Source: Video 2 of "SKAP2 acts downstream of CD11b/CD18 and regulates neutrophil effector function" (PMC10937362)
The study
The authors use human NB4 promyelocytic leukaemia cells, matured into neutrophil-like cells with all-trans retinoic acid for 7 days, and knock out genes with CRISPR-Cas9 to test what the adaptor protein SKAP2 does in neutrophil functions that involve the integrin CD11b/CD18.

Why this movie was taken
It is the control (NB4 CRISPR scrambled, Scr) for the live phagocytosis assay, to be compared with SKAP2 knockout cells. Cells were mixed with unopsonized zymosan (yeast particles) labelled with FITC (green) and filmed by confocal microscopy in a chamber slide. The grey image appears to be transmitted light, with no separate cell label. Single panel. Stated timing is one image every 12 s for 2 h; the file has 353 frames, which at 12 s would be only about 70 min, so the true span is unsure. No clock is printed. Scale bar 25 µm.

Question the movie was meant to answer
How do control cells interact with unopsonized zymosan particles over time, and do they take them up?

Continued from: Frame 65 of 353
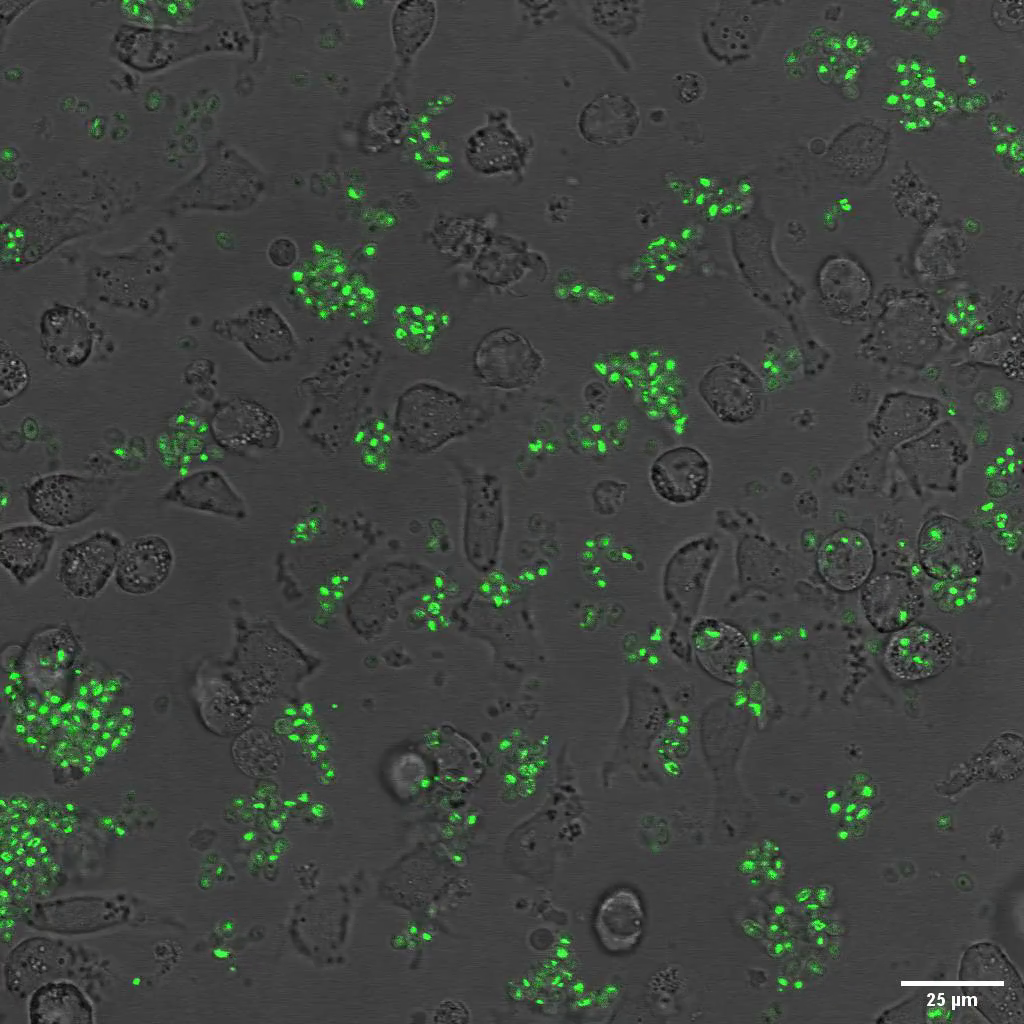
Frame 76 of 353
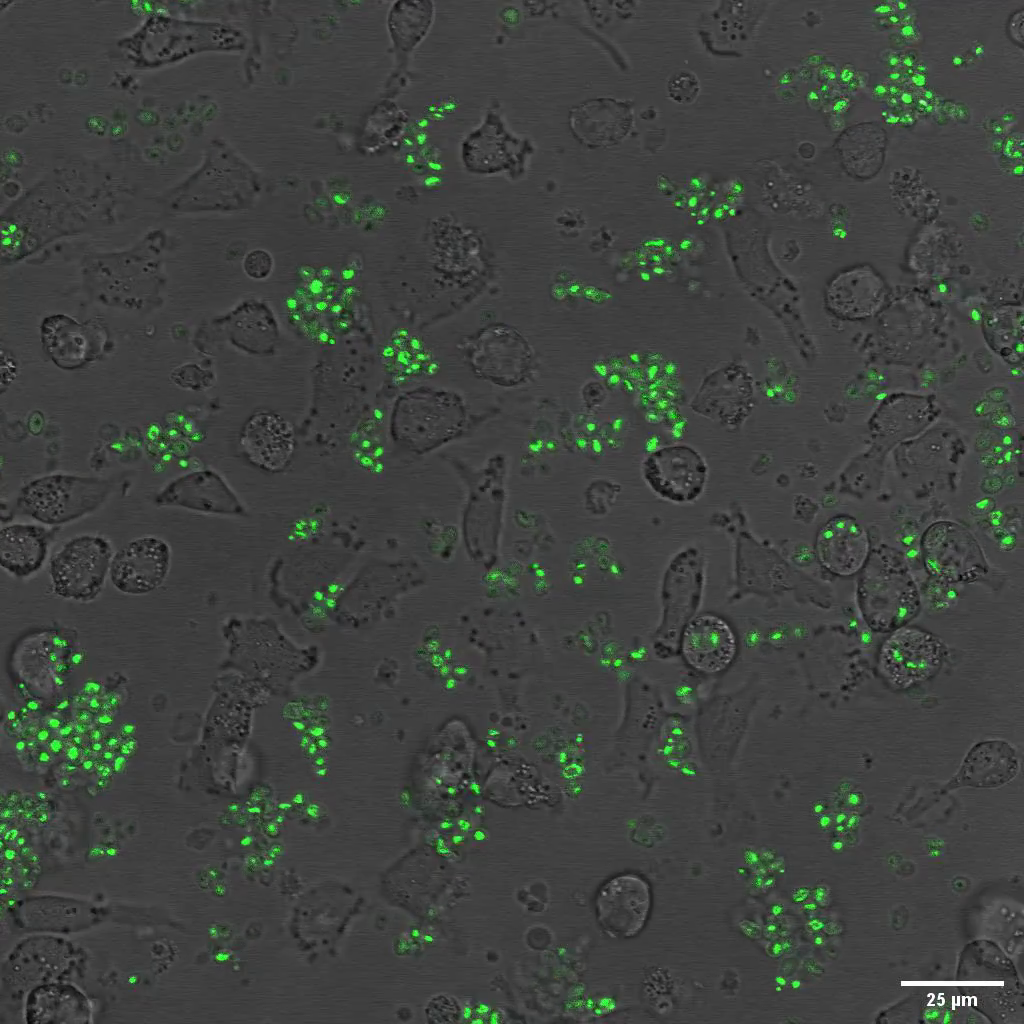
The lower cell of the touching pair gives stronger evidence that it truly holds zymosan. Within about two frames it rounds up, and it ends the interval about 4 µm from its earlier position, free of the particles that had clustered at its rim. Two FITC-bright spots stay within its outline, taking turns to be the brighter as though they were turning over, inside a smooth round area that could be a shared phagosome. Particles carried along while others are left behind are probably engulfed or firmly bound. The crowded group also keeps its particles, most clearly the lowest cell, with several, and the smooth upper round cell, with three near its edge.

Elsewhere, motility is breaking up zymosan without obvious capture. A spread cell below the centre crawls to a round neighbour, reverses, then travels over 20 µm in about five frames into a clump, which splits on either side of it. Actin-driven pushing probably overcomes the weak links between particles; this could free single ones for later uptake, but none is clearly taken here. Another cell leaves its large clump essentially intact, so contact alone still does not secure capture.

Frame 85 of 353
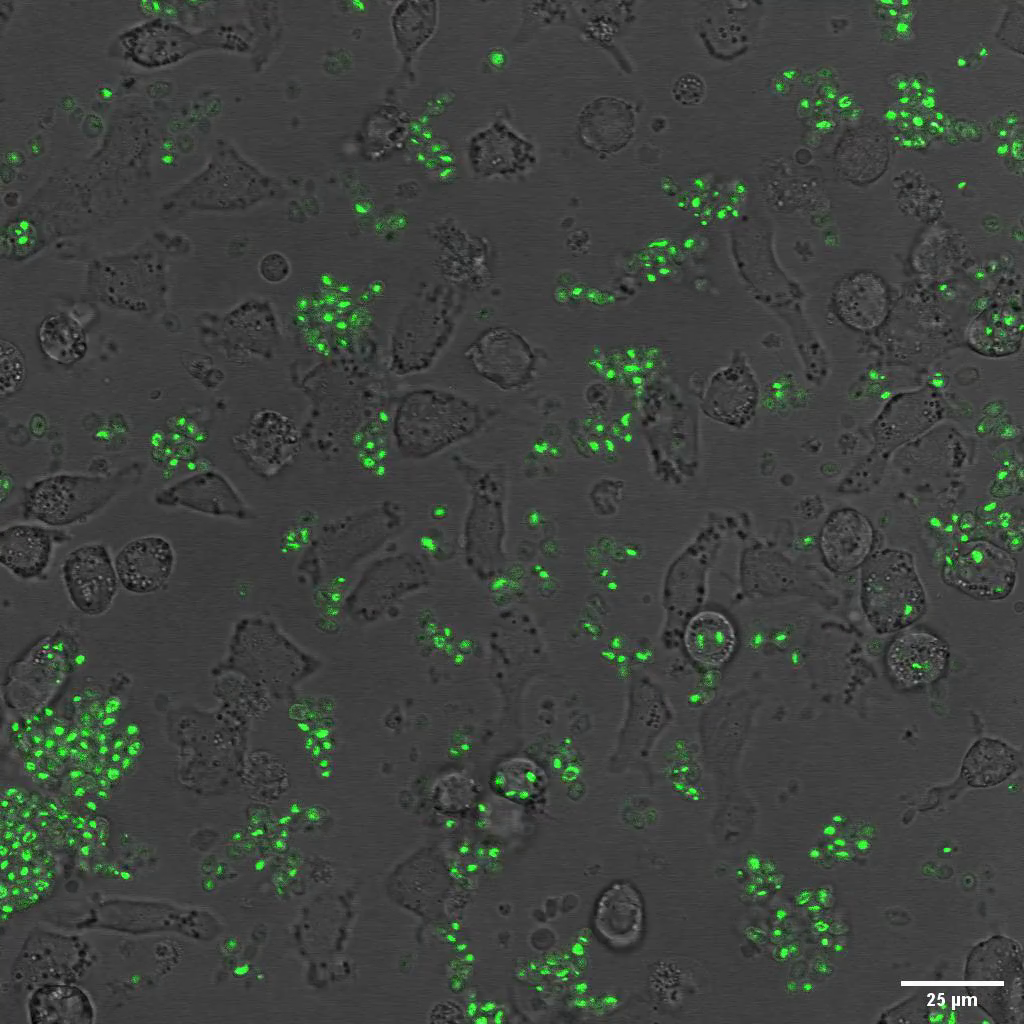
Spreading onto zymosan again breaks up a clump, while evidence for uptake grows elsewhere. The round cell beneath the large central clump holds still for about five frames, then flattens within about three into a body over 20 µm long that reaches up along the clump. The clump's nearest tail leaves as the cell arrives, and a single particle at the cell's rim is overrun near frame 82. The cell shows no clear load afterwards, so that particle was covered, taken in or pushed away. The abrupt switch suggests adhesion releasing stored membrane folds while actin drives the front outward.

Below the centre, two overlapping cells shift and round up among particles, and one now has several FITC-bright spots within its outline. It is a new uptake candidate, though I cannot follow its identity through the jumble. At the field's edge above the crowded group, a granular cell moves in with several bright spots already inside its outline.

The lower cell of the touching pair keeps its two spots, still side by side within a smooth round boundary. In the crowded group, the smooth upper cell has lost its distinct particles from view, while the lowest still holds at least two. Focus or rotation could hide the others.

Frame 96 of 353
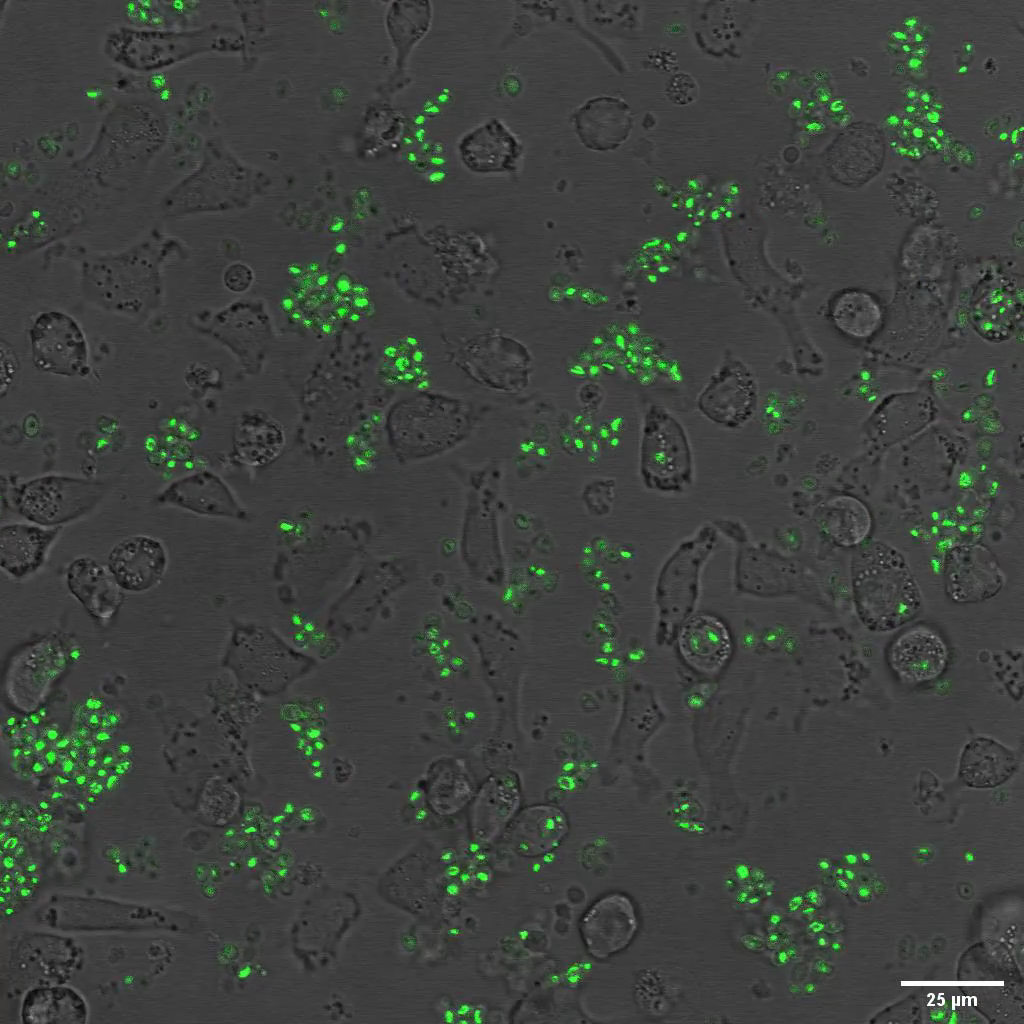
The cell that spread along the large central clump probably came away with one zymosan particle. It draws back from the clump over about seven frames, then shortens into a compact spindle that stands clear of it. From frame 93 a single FITC-bright spot shows within its outline, beside several pale granules that it already had before it spread. Actomyosin contraction probably pulled the spread membrane back around a particle it had already gripped or enclosed, perhaps the one it overran earlier. The late appearance could be the body thickening into the focal plane, so I cannot date the uptake.

Below the centre, the jumble resolves into three cells side by side; at least the rightmost contains a bright spot, supporting uptake there. The lower cell of the touching pair still holds its particles, and so does the crowded group's lowest cell, but the round candidate has lost its bright one from view, weakening that case again. The mobile cell near the granular body reaches toward a newly arrived clump and withdraws without a visible load.

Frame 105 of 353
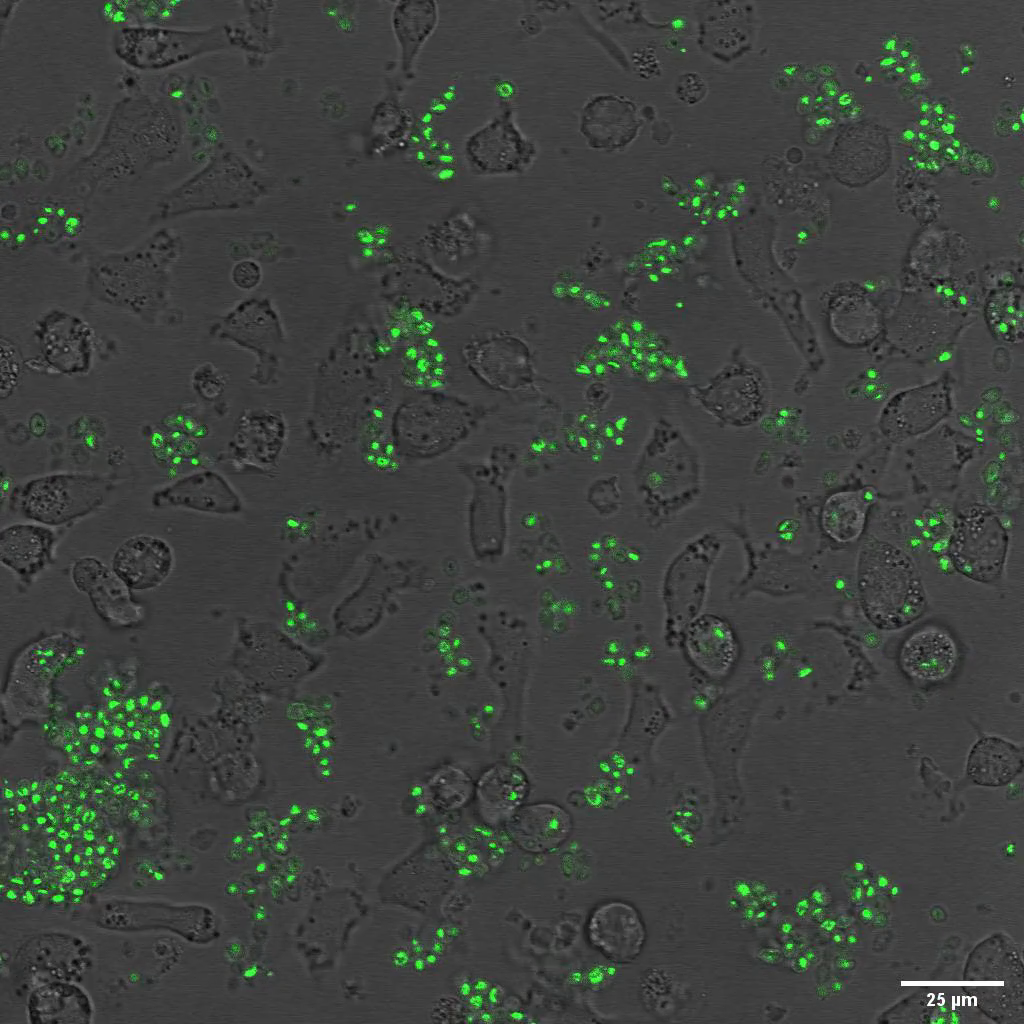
Possession of zymosan still looks easier to gain than to confirm. The spindle-shaped cell that left the central clump flattens again within about five frames, and its one FITC spot dims without moving far within the cell. Spreading could lower a held particle out of the focal plane, so the dimming does not mean release.

Below the centre, the middle of the three adjoining cells rounds up and now shows distinct FITC-bright spots, while the rightmost keeps its own, so uptake there gains some support. The lower cell of the touching pair keeps one bright spot while its partner fades in place, again more like a change of focus or of the dye than the particle being let go.

The cell beside the large aggregate elongates, and spots at its far end sharpen, reviving it as a candidate. The aggregate itself fades and returns, so it is probably still only loosely anchored.

Another large clump shifts roughly 20–25 µm within two frames to join a neighbour beside a spread cell; pushing, pulling or drift could explain this.

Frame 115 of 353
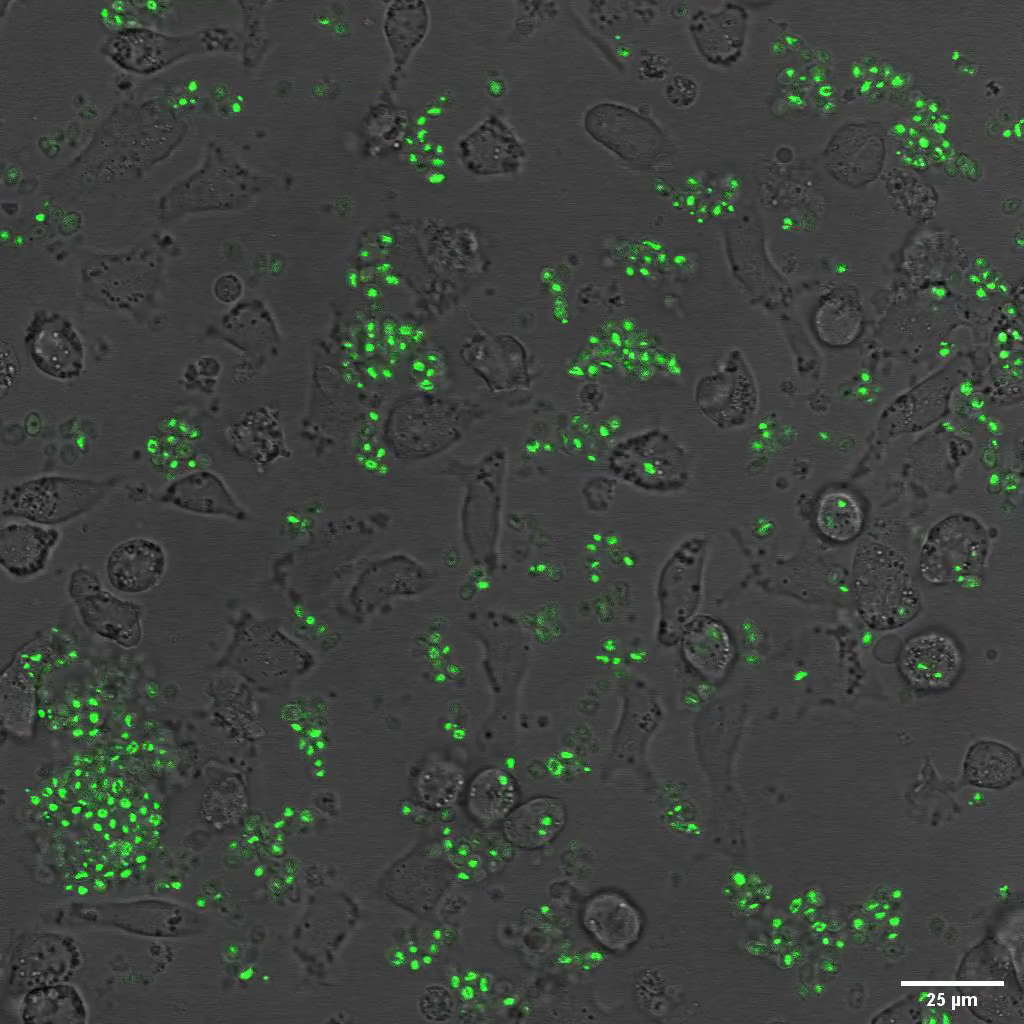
One cell now takes up a particle almost in full view. The smooth upper round cell of the crowded group draws its outline out to a FITC-bright particle at frame 105. The particle stays at the rim to frame 108, lies inside a smooth, closed outline by about frame 109, and by frame 113 has moved inward from about 8 to 3 µm from the cell's centre. A dimmer spot stays elsewhere within the cell throughout. This is what an actin-driven cup closing and carrying its phagosome inward should look like, though its edges are not resolved. Enclosure takes about 50 s at the stated rate, or 80 s if the file spans two hours; single primary neutrophils took roughly 80–125 s for serum-coated zymosan (PMC3551912).

The cell that spread after leaving the central clump shows its single spot brightly again within about two frames, then contracts into a compact oval that keeps it, so flattening had hidden rather than lost it. The upper cell's neighbour to the right shifts about 6 µm onto a loose group, most of which disappears from view: covered, displaced or taken in. The group's lowest cell and two of the three adjoining cells keep their spots; the touching pair's lower cell has only a fading one.

The large aggregate slides several micrometres with many of its particles still together, so it remains poorly anchored and mostly undismantled.

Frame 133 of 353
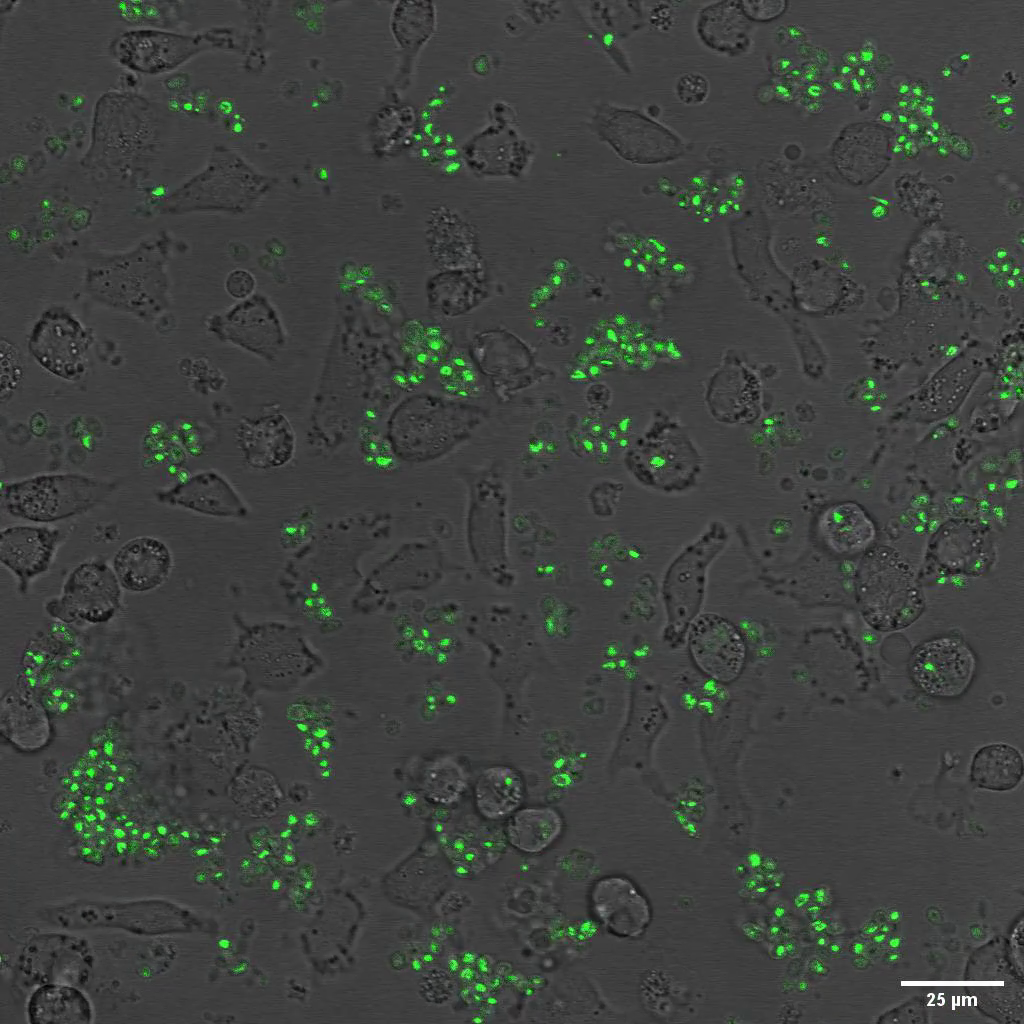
Cells that hold zymosan now keep it while loose clumps are still rearranged around them. The oval cell that drew back from the central clump shows a FITC-bright spot throughout, dimming only briefly, while its outline ruffles and it shifts a few micrometres. The crowded group's upper round cell keeps the particle it enclosed and a dimmer second spot, and the lowest cell also keeps spots. A particle that stays with a remodelling cell is probably engulfed. Their right-hand neighbour has particles mainly around its rim, which favours attachment there.

The large aggregate seems to open within about three frames into a curved band and a separate group beside a cell, but blurred particles fill the gap, so its middle has probably tilted or lifted out of focus. Another big clump leaves focus and then returns about 12 µm nearer a round cell, uncovering a flat cell beside it. Cells tugging from below could do this, but so could drift; neither clump is visibly eaten.

The touching pair's lower cell and the rightmost of the three adjoining cells no longer show clear spots. In the paired cell they faded where they lay, so release is not shown; loss of focus or fading of the dye inside a phagosome are both possible.

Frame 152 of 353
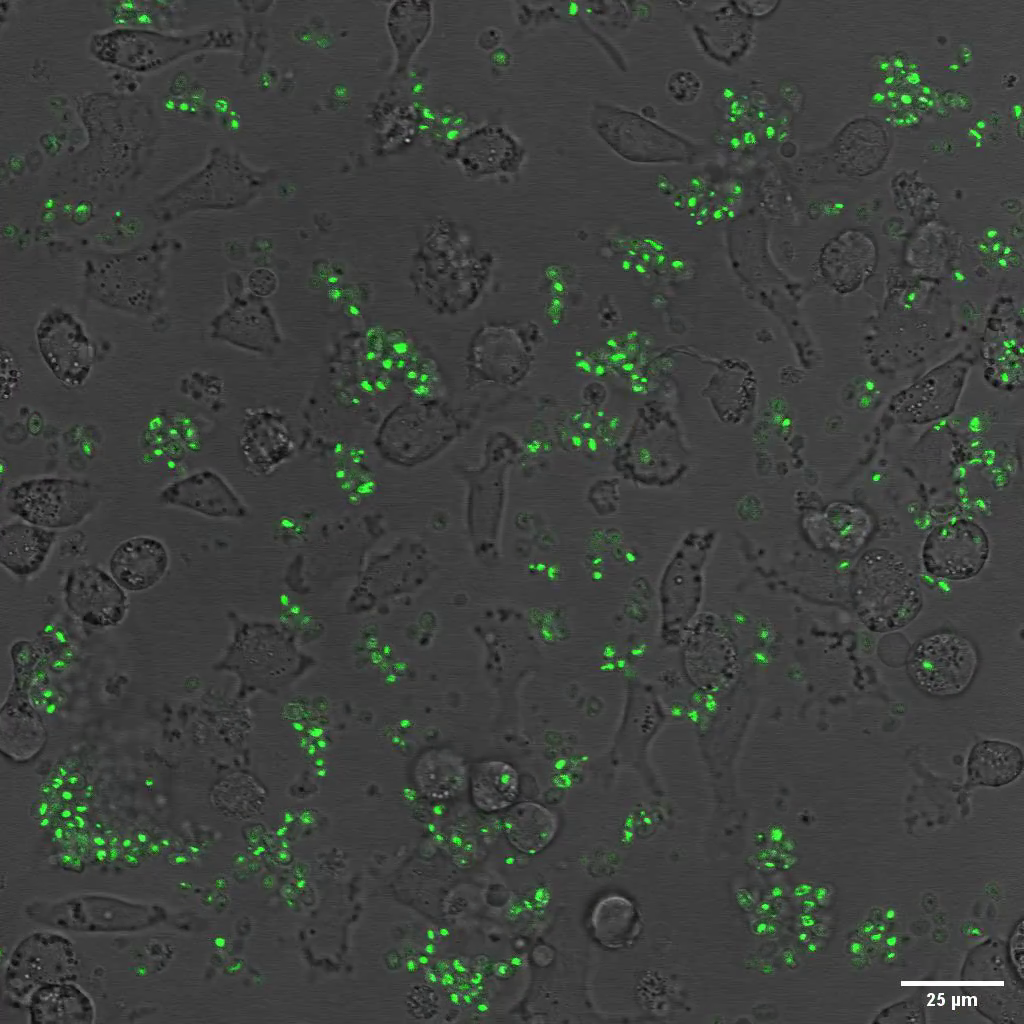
Holding zymosan and reaching for more now look compatible. The oval cell that kept a FITC-bright spot loosens into a broader body against the neighbouring clump. Its spot shifts and dims but returns faintly, as expected if spreading carries a held particle out of focus. The crowded group's lowest cell keeps its spot, and the middle of the three adjoining cells shows one again. The group's right-hand neighbour rounds up with particles still mainly at its rim, so attachment remains likelier there.

New contacts are still exploratory. An elongated cell lies nearly straight, then within about three frames pushes a bent tip toward a small particle group, probably by actin assembly. A thin strand links another cell to the large central clump just as that clump's edge clears; it could be a pulling tether or a retraction fibre.

The mobile cell and granular body now form one granular mass. Overlap is the simplest reading; engulfment of a dying cell is possible but unproven.

